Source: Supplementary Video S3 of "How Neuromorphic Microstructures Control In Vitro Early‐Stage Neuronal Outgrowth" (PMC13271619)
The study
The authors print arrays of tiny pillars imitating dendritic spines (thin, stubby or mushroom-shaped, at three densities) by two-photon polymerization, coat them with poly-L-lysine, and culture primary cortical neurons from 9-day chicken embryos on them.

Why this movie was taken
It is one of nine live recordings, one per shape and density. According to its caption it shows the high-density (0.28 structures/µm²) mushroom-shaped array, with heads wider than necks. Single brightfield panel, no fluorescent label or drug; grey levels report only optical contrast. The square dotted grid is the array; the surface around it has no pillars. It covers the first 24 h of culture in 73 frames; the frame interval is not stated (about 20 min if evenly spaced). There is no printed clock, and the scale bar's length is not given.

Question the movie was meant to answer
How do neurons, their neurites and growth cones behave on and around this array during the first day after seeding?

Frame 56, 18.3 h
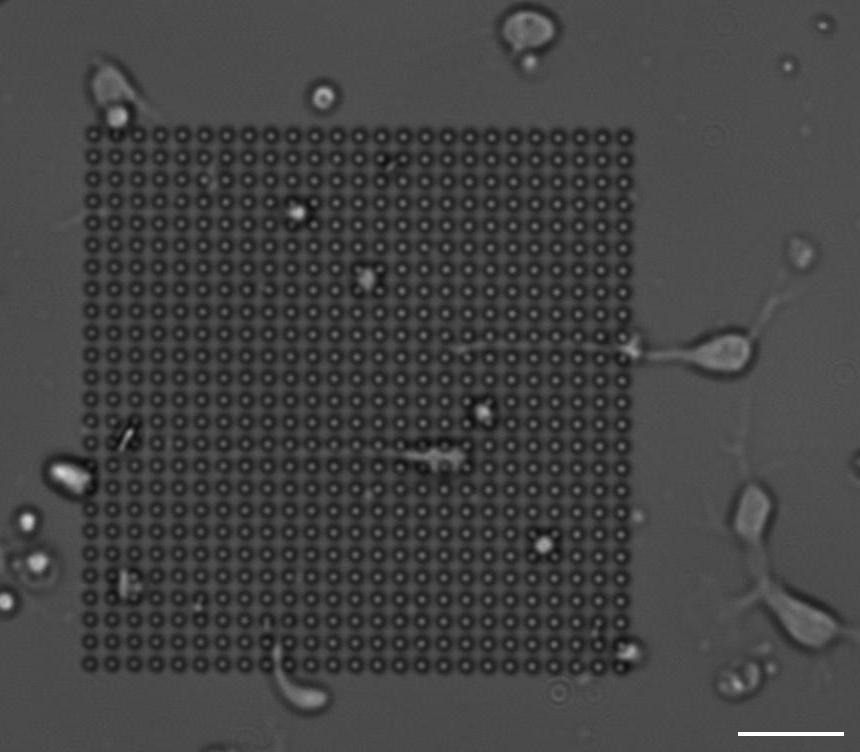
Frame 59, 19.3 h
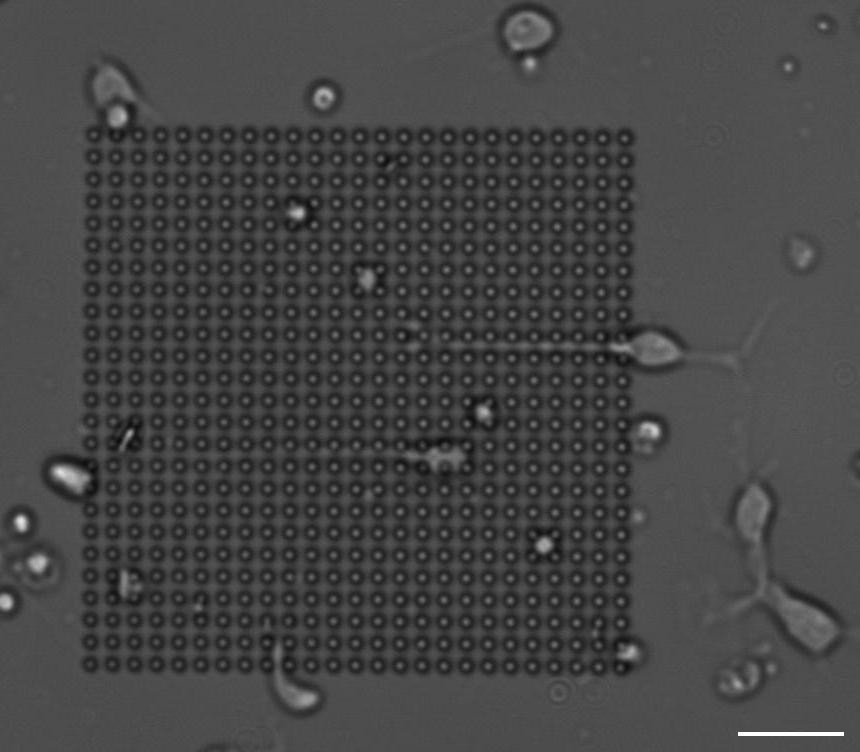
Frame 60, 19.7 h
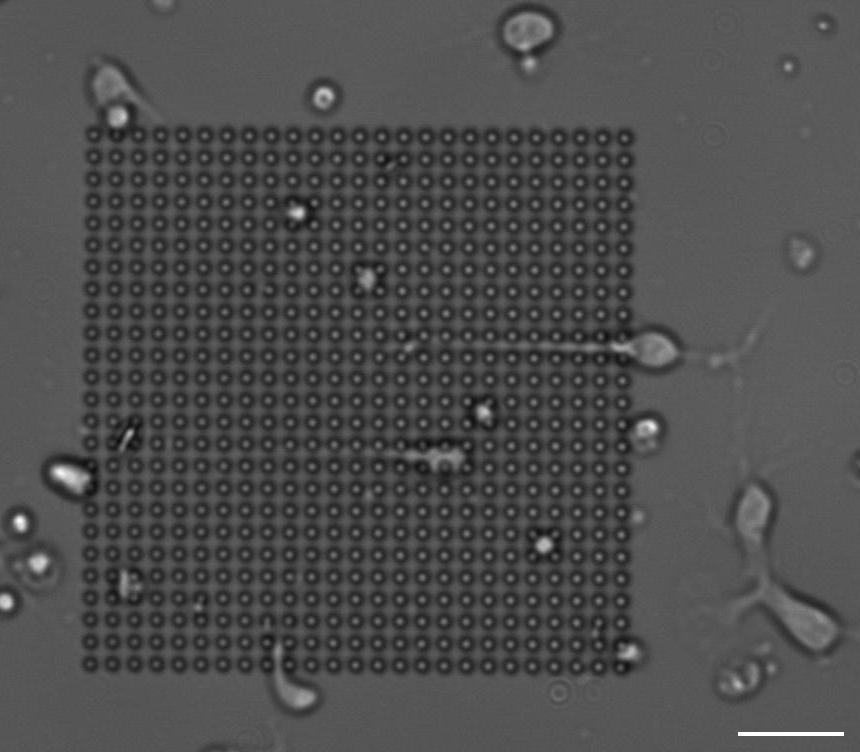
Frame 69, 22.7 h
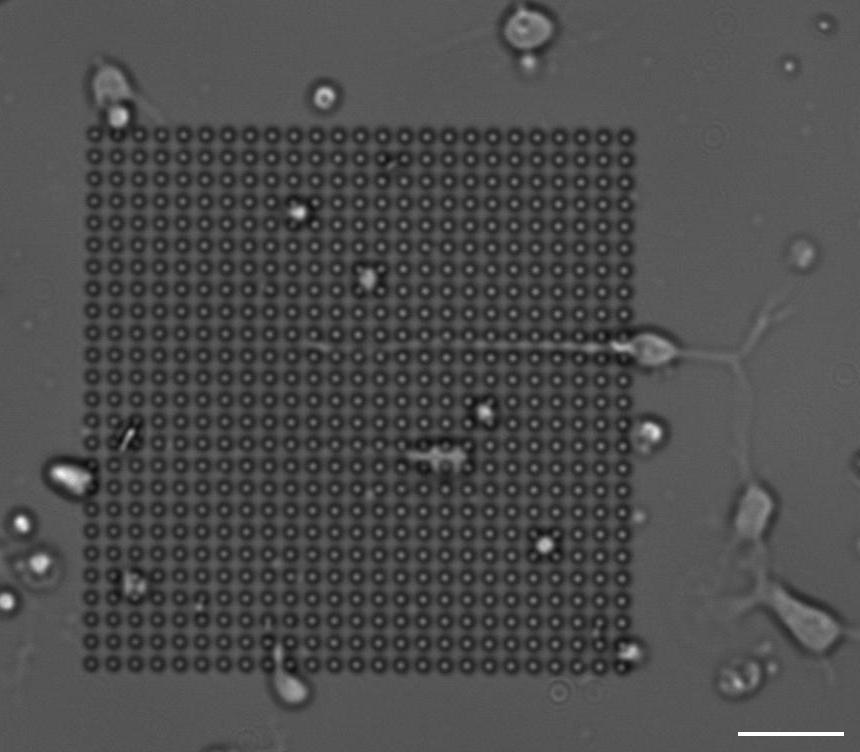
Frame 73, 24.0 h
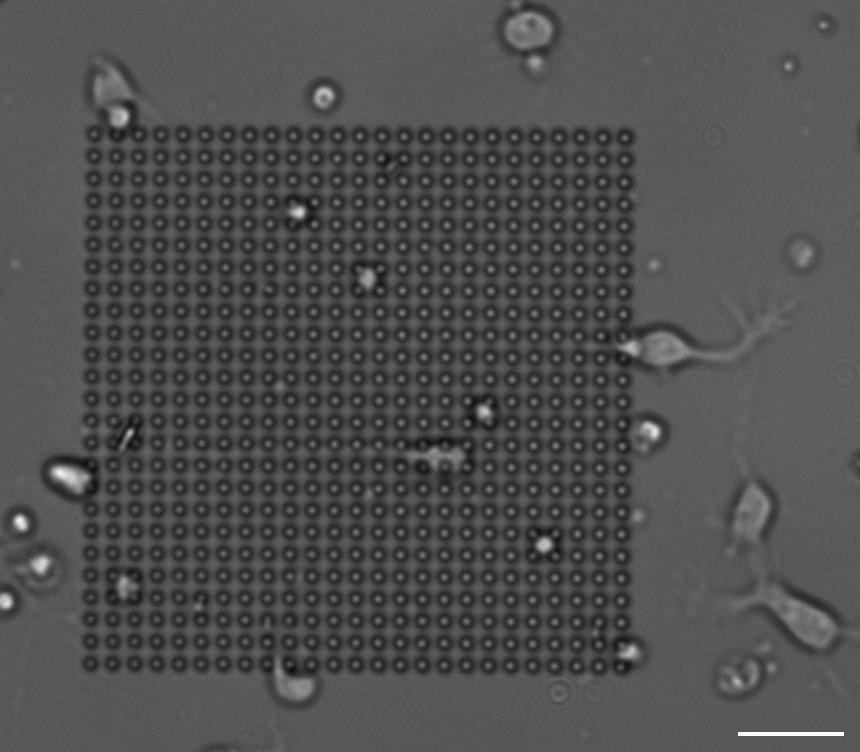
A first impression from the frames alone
Long established lane neurite thins in place within about 40 min while the opposite process thickens. Seen: the leading neurite ran far into the pillar lane at 23.3 h; by 23.7 h its shaft had lost much of its contrast although a swollen tip stayed near its former place, and at 24.0 h only a bright stub and a faint trace remain. The soma recoiled slightly and the rear process became thicker and more branched. Established: neurons can switch their dominant neurite, but simple retraction usually reels the tip in. Inference: thinning with the tip still in place suggests local shaft collapse, cytoplasmic drainage or severing, followed by repolarization. The central cell's neurite on the same array persists, which argues against general detachment or focus alone.

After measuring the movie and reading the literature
A neurite fades in place, probably reversibly
In the last two frames a young neuron's longest process between printed pillars lost most of its visible contrast along its length while a spot stayed near its old tip, but earlier fades in this cell and in one cell on flat surface all recovered, so this may be ordinary fluctuation that the movie ended too soon to resolve.

The decisive test, whether the shaft refills after 24 h, cannot be run: the movie stops at the event. What is left is one event in one cell.

The neuron at the array edge sends its longest process into a lane between pillars, draws its soma up to the edge and keeps extending until frame 71. I registered the frames, removed the pillars by two methods and measured the shaft. The first reader's observation is there. Between frames 71 and 73 contrast fell to about a third along the shaft, and in finer bins the far half reached background, while pillar contrast and empty lanes stayed steady. A spot near the old tip is clear in frame 72, about 18 px back, and marginal in frame 73. The rear process doubled in contrast and branched, and the soma edge moved back 12 px.

The proposed cause is a different matter. The same shaft had faded to 38% of its proximal peak by frame 63 and fully recovered by frame 68, while its tip advanced. In Video S6, one process of a neuron on flat surface faded at least 40% five times; four recovered and the last was still open at the end. So five of five completed fades, in two neurites, were reversible, and the pillars are not required. The final fade reached 16-27% of peak, deeper than this neurite's earlier fade but, near the soma, not much deeper than the S6 troughs. A deep trough is therefore my preferred reading, at about 65%; true collapse or retraction stays possible at about 20%.

Several measurements went against a material-exchange or repolarization story. Before the event the two processes did not oppose each other (r = -0.03). The apparent link between a faint shaft and a rearward soma did not pass a shift test (p = 0.17), and in S6 opposition was weak (p = 0.087). Severing is unlikely, since the residue is graded from the soma with no sharp gap. A change in the neurite's own height cannot be excluded.

The paper scores retraction as change of traced length, and Fig. 2A(i) appears to show this cell earlier. Figs S6, S11 and S12 could not be opened as images. Winans et al. already report transient shaft widening behind actin waves in competing neurites, so the fluctuation is a known kind. Only the depth of this last fade with a tip spot left behind is unmatched in what I read, and two frames cannot make it a new phenomenon. Longer recording with a volume label would settle it.

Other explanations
1. Terminal shaft collapse or retraction leaving a remnant, then repolarization (about 20%). For: deepest fade on record here, distal half at background, rear process thickest in frame 73 since the soma moved up to the array. Against: tip had just been advancing; no later frames; no opposition of the two processes before the event (r = -0.03 over frames 60-71).
2. Severing (about 5%). For: isolated tip spot in frame 72. Against: residue graded from the soma, no gap with two bright ends.
3. Neurite changed height (about 8%). For: brightfield, no z-stack. Against: pillar contrast steady, rear process changes together. Not excludable for the neurite alone.
4. Registration or compression artefact (about 2%). Against: two background subtractions agree, empty lanes stay at noise.
Simple reeling-in of the tip is disfavoured: about 18 px of retreat while the shaft vanished. The first reader's control, the central neurite, also fluctuates (0.03-0.21), so it is a weak control.

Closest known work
Nearest opened: PMC4805541 (Winans 2016; passages read). Same: neurite shafts transiently widen, with more volume in and behind actin waves, and neurites stochastically retract and elongate before axon choice. Differs: hippocampal cells with labels; emphasis on widening, not on loss to background with a tip spot left. What is left as new: only that single last event, in one cell and two frames.
PMC13538037 (Nature 2026; passages read): soma-initiated waves retract neurites and then extend one. Differs: extension and retraction of cortical pyramidal neurites; no shaft thinning in passages read.
PMC9635824 (2022; passages read): microtubule density cycles in neurites before axon formation. Differs: tubulin signal, not optical contrast.
PMC5741660 (2017; passages read): actin waves cause transient 15-20 µm growth cone retraction. Differs: tip pulled back.
Not opened, abstracts only: PMC3911915 and PMC3240471 (competing branches), PMC12457675 (actin waves on nanotopography).

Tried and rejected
Results against a special reading: proximal shaft against rear process before the event r = -0.03; shaft against soma edge r = -0.71 but shift p = 0.17, so the coupling I cited in my first draft is withdrawn; S6 opposite processes r = -0.27, shift p = 0.087, and frame-to-frame r = -0.13; S6 left process also correlates with its empty control line, r = 0.30, though the control spans only 0.018-0.032. Frame 73 tip spot is marginal (p = 0.034) and would not survive correction for several frames.
Methods dropped: threshold soma segmentation that merged soma and rear process; wide tip search that caught a drifting particle in frame 73; central-cell bins that missed the shaft. The 40% fade and 80% recovery limits were chosen after seeing the traces. Other S6 cells were viewed but not measured. Searches for trailing remnants and process reversal found nothing close.

